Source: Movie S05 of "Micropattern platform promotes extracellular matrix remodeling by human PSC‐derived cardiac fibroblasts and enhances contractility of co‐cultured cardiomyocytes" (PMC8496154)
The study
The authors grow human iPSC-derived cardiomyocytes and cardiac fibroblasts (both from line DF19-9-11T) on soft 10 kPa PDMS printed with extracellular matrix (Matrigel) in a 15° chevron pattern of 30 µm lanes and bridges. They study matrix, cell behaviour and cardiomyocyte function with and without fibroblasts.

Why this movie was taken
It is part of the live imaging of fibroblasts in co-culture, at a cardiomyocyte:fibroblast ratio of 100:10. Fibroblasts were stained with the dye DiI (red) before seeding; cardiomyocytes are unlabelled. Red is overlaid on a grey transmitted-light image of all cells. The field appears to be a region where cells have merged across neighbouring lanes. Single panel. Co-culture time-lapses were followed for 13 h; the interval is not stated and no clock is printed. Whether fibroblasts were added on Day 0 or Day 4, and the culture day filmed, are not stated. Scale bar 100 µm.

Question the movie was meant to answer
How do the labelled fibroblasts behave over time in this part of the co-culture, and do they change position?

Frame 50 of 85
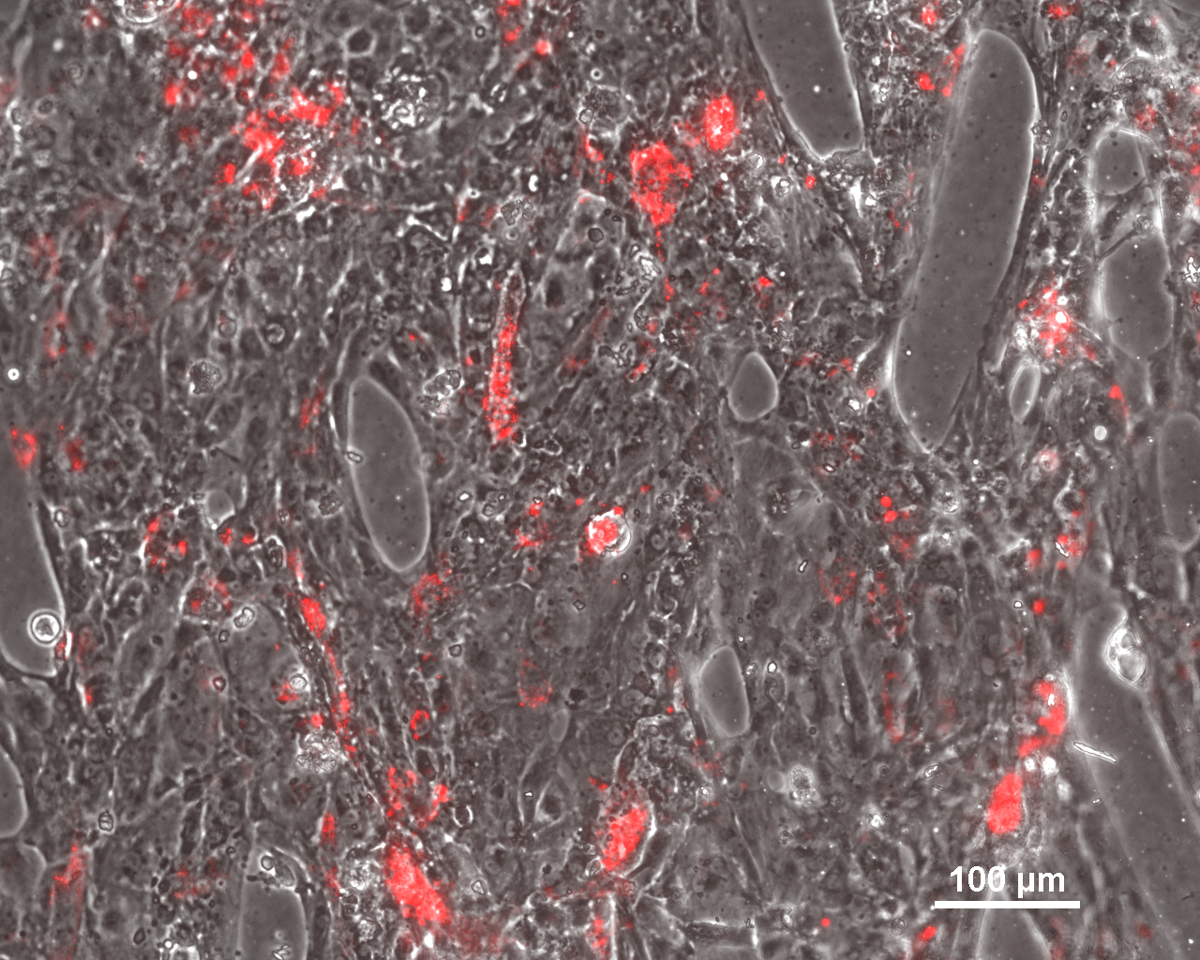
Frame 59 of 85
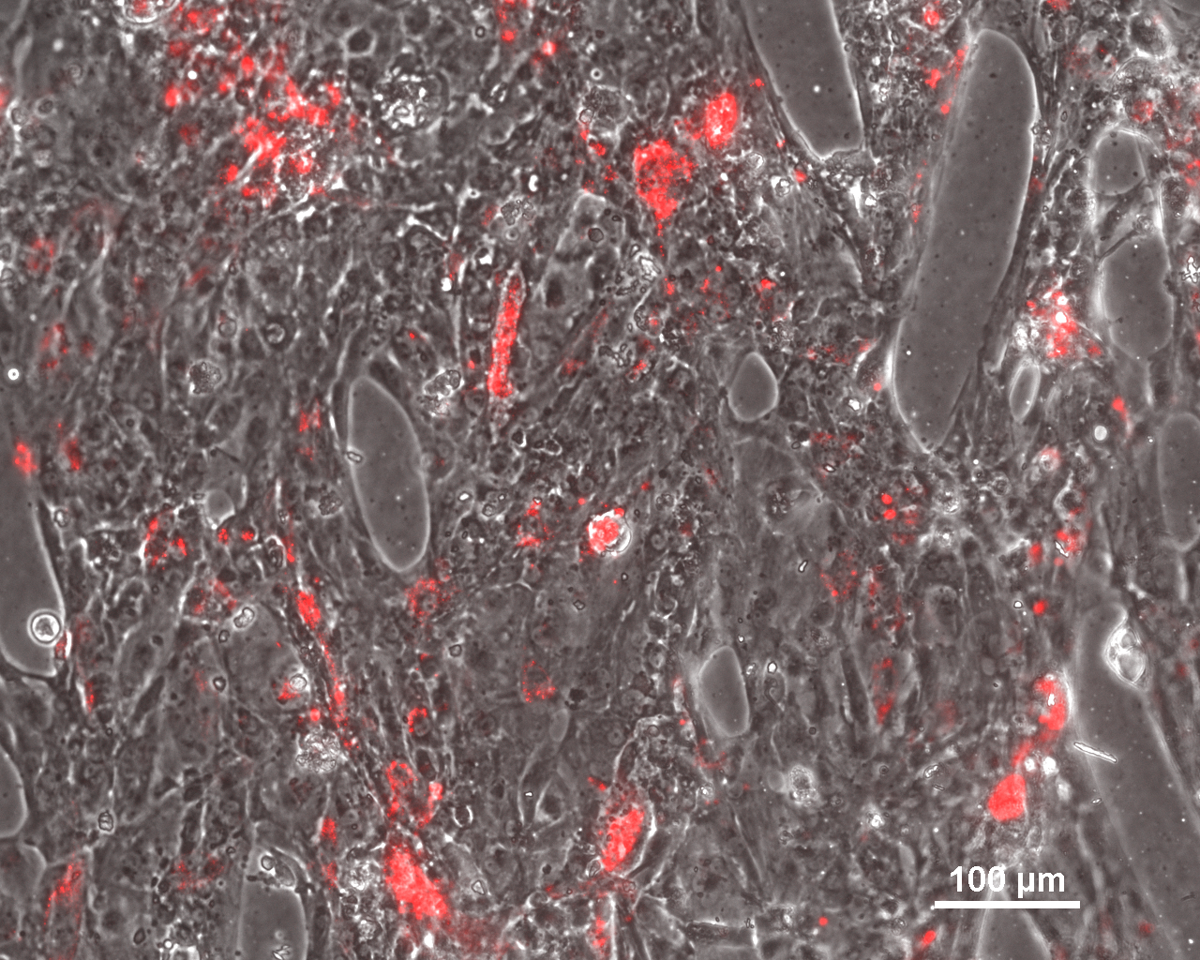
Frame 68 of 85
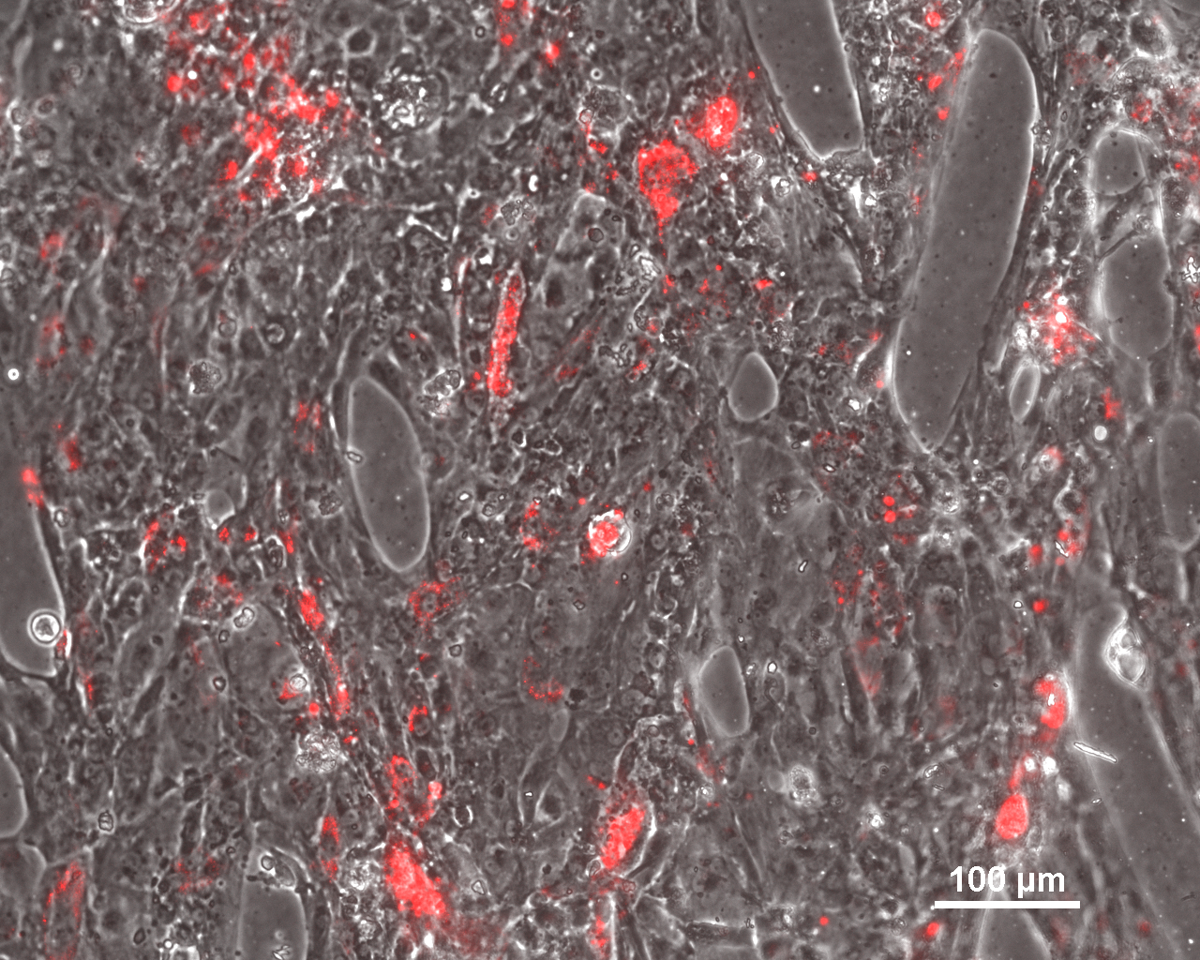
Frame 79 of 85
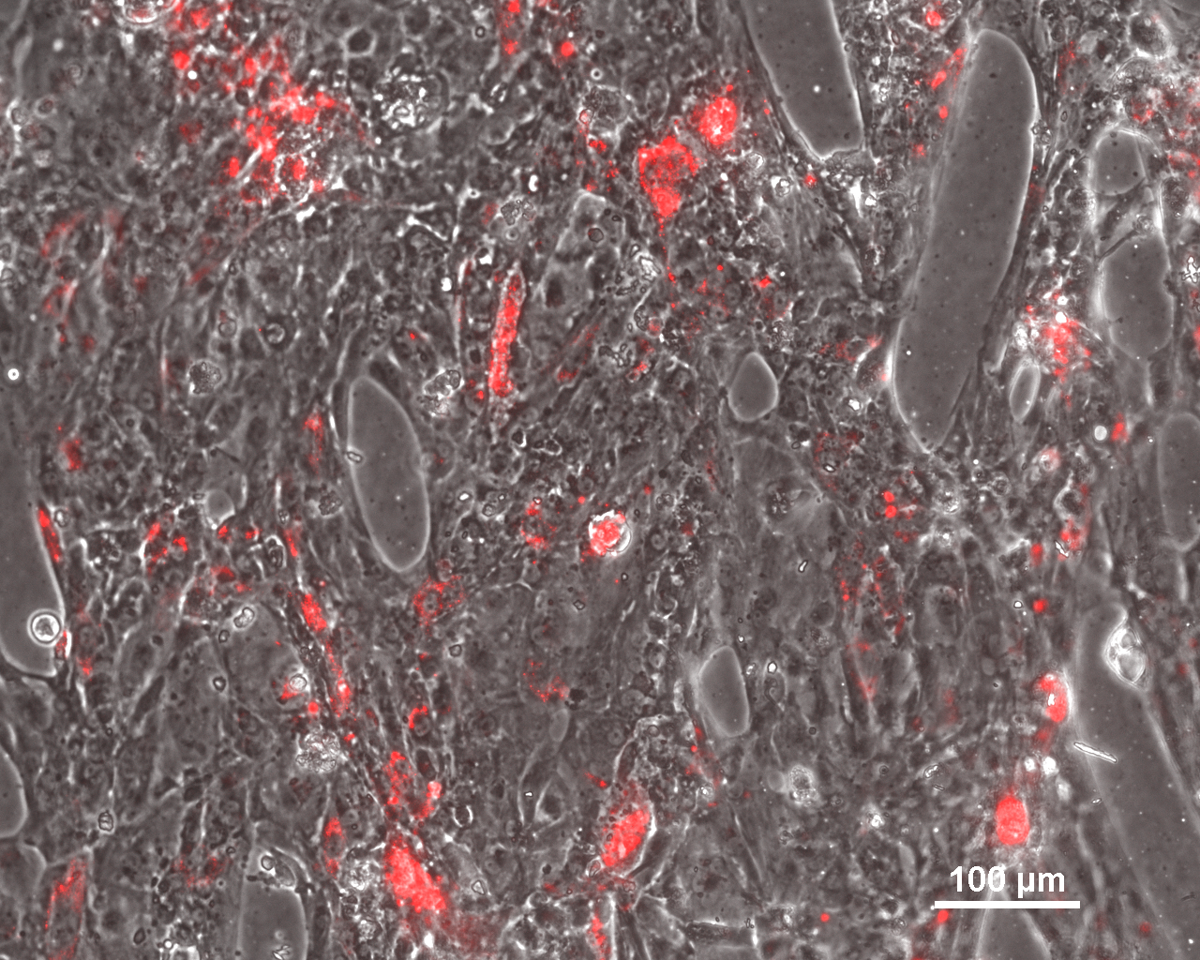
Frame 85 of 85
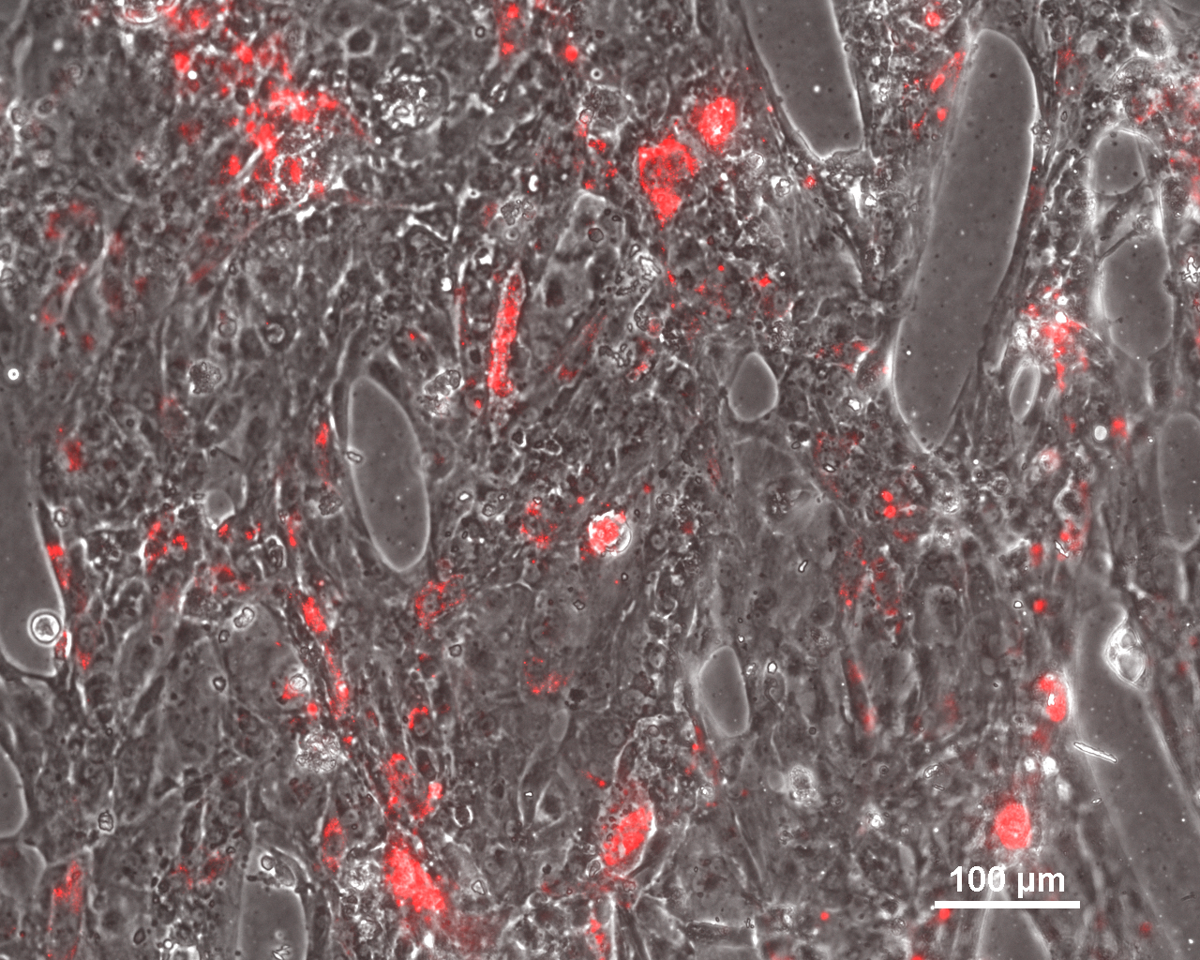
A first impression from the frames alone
A long-stationary cell starts a sustained run along the rim of a bare gap. Seen: this cell remains near one place for about two thirds of the movie, changing between filled and ring shapes. It then elongates and slides along the mapped rim, covering about 20 µm by frame 68 and a further 50–55 µm by frame 85, with both ends moving and dye gathering at the rear. Inference: reaching the rim may release it from crowding or supply aligned matrix or tension as a guide. The late switch from stationary to persistent is the unusual part. The gap is known only from a still, and this is one cell.

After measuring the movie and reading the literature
Parked fibroblast later runs along gap edge
One dye-marked heart fibroblast sat beside a bare gap for two thirds of the movie and then crawled about 70 µm along the gap's edge; similar waits followed by runs were counted both near gaps and deep in the sheet, so the edge is a likely guide but is not shown to be the trigger.

What triggers the run cannot be tested here: the grey image is one frozen frame, beat phase was not recorded, and this is one cell. What is seen is sound. Beside the upper tip of a bare gap, one DiI-labelled fibroblast stays within about 10 µm for 55 frames, its dye alternating between patch and ring. It then moves 73 µm net in 26 frames, almost straight (persistence 0.95, against 0.28 before) and parallel to the mapped rim. Drift and refocusing do not explain this; neighbouring labels stay put. The first reading needs two corrections. The change begins at frame 57, when a tail spot vanishes, with a lull before the main run from about 61. And the cell slides while compact, lengthening from about 25 to 47 µm only later.

That reaching the rim released the cell is not supported. As far as the still shows, it was already within 5 µm of the gap throughout its wait. Counting dye-spot tracks that wait and then run gives 3 of 16 within 20 µm of a gap, 5 of 22 at 20-40 µm and 7 of 86 farther away. Switching therefore does not need a rim. The count also cuts against me: switching is two to three times commoner near gaps (within 40 µm 8/38 against 7/86, p = 0.069; within 20 µm p = 0.19), and the three closest switches are the longest. One of those three joins separate objects, and without it the excess within 20 µm is 2/15 (p = 0.62). A modest effect of edges, as the paper itself states, remains open.

My reading, by inference, is ordinary stop-and-go crawling along a guiding edge. The paper says co-cultured fibroblasts migrate along lane edges and are less motile in the middle of merged regions, citing this movie; Fig S8 shows a fibroblast stretched along such a rim. Figs 4, S5 and S7 show the merging and the remaining gaps, not migration. Spontaneous switching on adhesive lanes is known in other cells, and alignment along non-adhesive gaps too. Two of eight lane kymographs of fibroblasts alone show pause-then-run by eye; three rim kymographs in the co-culture movie S04 show no clean switch. Speed, 0.3-0.5 µm/min on either inferred interval, fits the paper. Only this cell's switch in time is left as new.

A small lead is that the tail vanishes during a field-wide jerk, probably a beat. But 16 of 84 steps jerk, so chance is about one in five. Live phase contrast, beat timing and many verified cells would be needed.

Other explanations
1) Reaching the rim triggers the run (first reader): about 8%. Against: the centroid was already 0.7-5 µm from the mapped gap through the wait, and 7 of 86 far tracks also switch. For: the non-significant near-gap excess and larger runs above; the live rim position before the still is unknown, so a rim that changed locally at about frame 57 is not excluded. Alignment does not decide: near-rim runs lie 6-15 degrees from the rim against 9-86 far away, but rims and lanes share a near-vertical axis. 2) Rim moved and carried the cell: about 3%; labels beside this rim stayed put, though rims do change in S04. 3) Drift, refocus or beat displacement explains the run: under 2%; may add to the 56-57 jump. 4) Beat-assisted tail release: about 4%, see novel case. 5) Dye transfer or a non-fibroblast: about 3%, no identity marker; the label moves as one compact body.

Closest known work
Nearest: PMC8496154 (opened, source): same cells and movie; reports edge-following and lower motility in merged regions. What is left: the switch in time of one cell. PMC11062138 (opened): review; cells on 1D lanes (MDA-MB-231 named) switch spontaneously between spread and moving states, so the switch itself is a known kind; differs in cell type and in having no cardiomyocyte sheet. PMC7357833 (opened): alignment from avoiding non-adhesive gaps; concerns orientation, not timing. PMC5863766 (not opened; search abstract): rear-driven or front-driven initiation of migration.

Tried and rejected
Whole-image phase correlation was dominated by static texture, replaced by tile matching. First gap mask missed gaps (near v far displacement p = 0.13); redrawn by hand. The idea that the still is late and shows this cell as the dark spindle: landmarks not decisive, not claimed. Track 116 joins speckled objects; dropping it gives 2/15 v 7/86, p = 0.62. The fast interior track 165 (63 µm) is only 35 frames long, too short for the pause criterion, so it counts as a run, not a switch. S04 rim kymographs gave no clean switch. My earlier odds of 1 in 8-10 for the beat coincidence were too favourable.

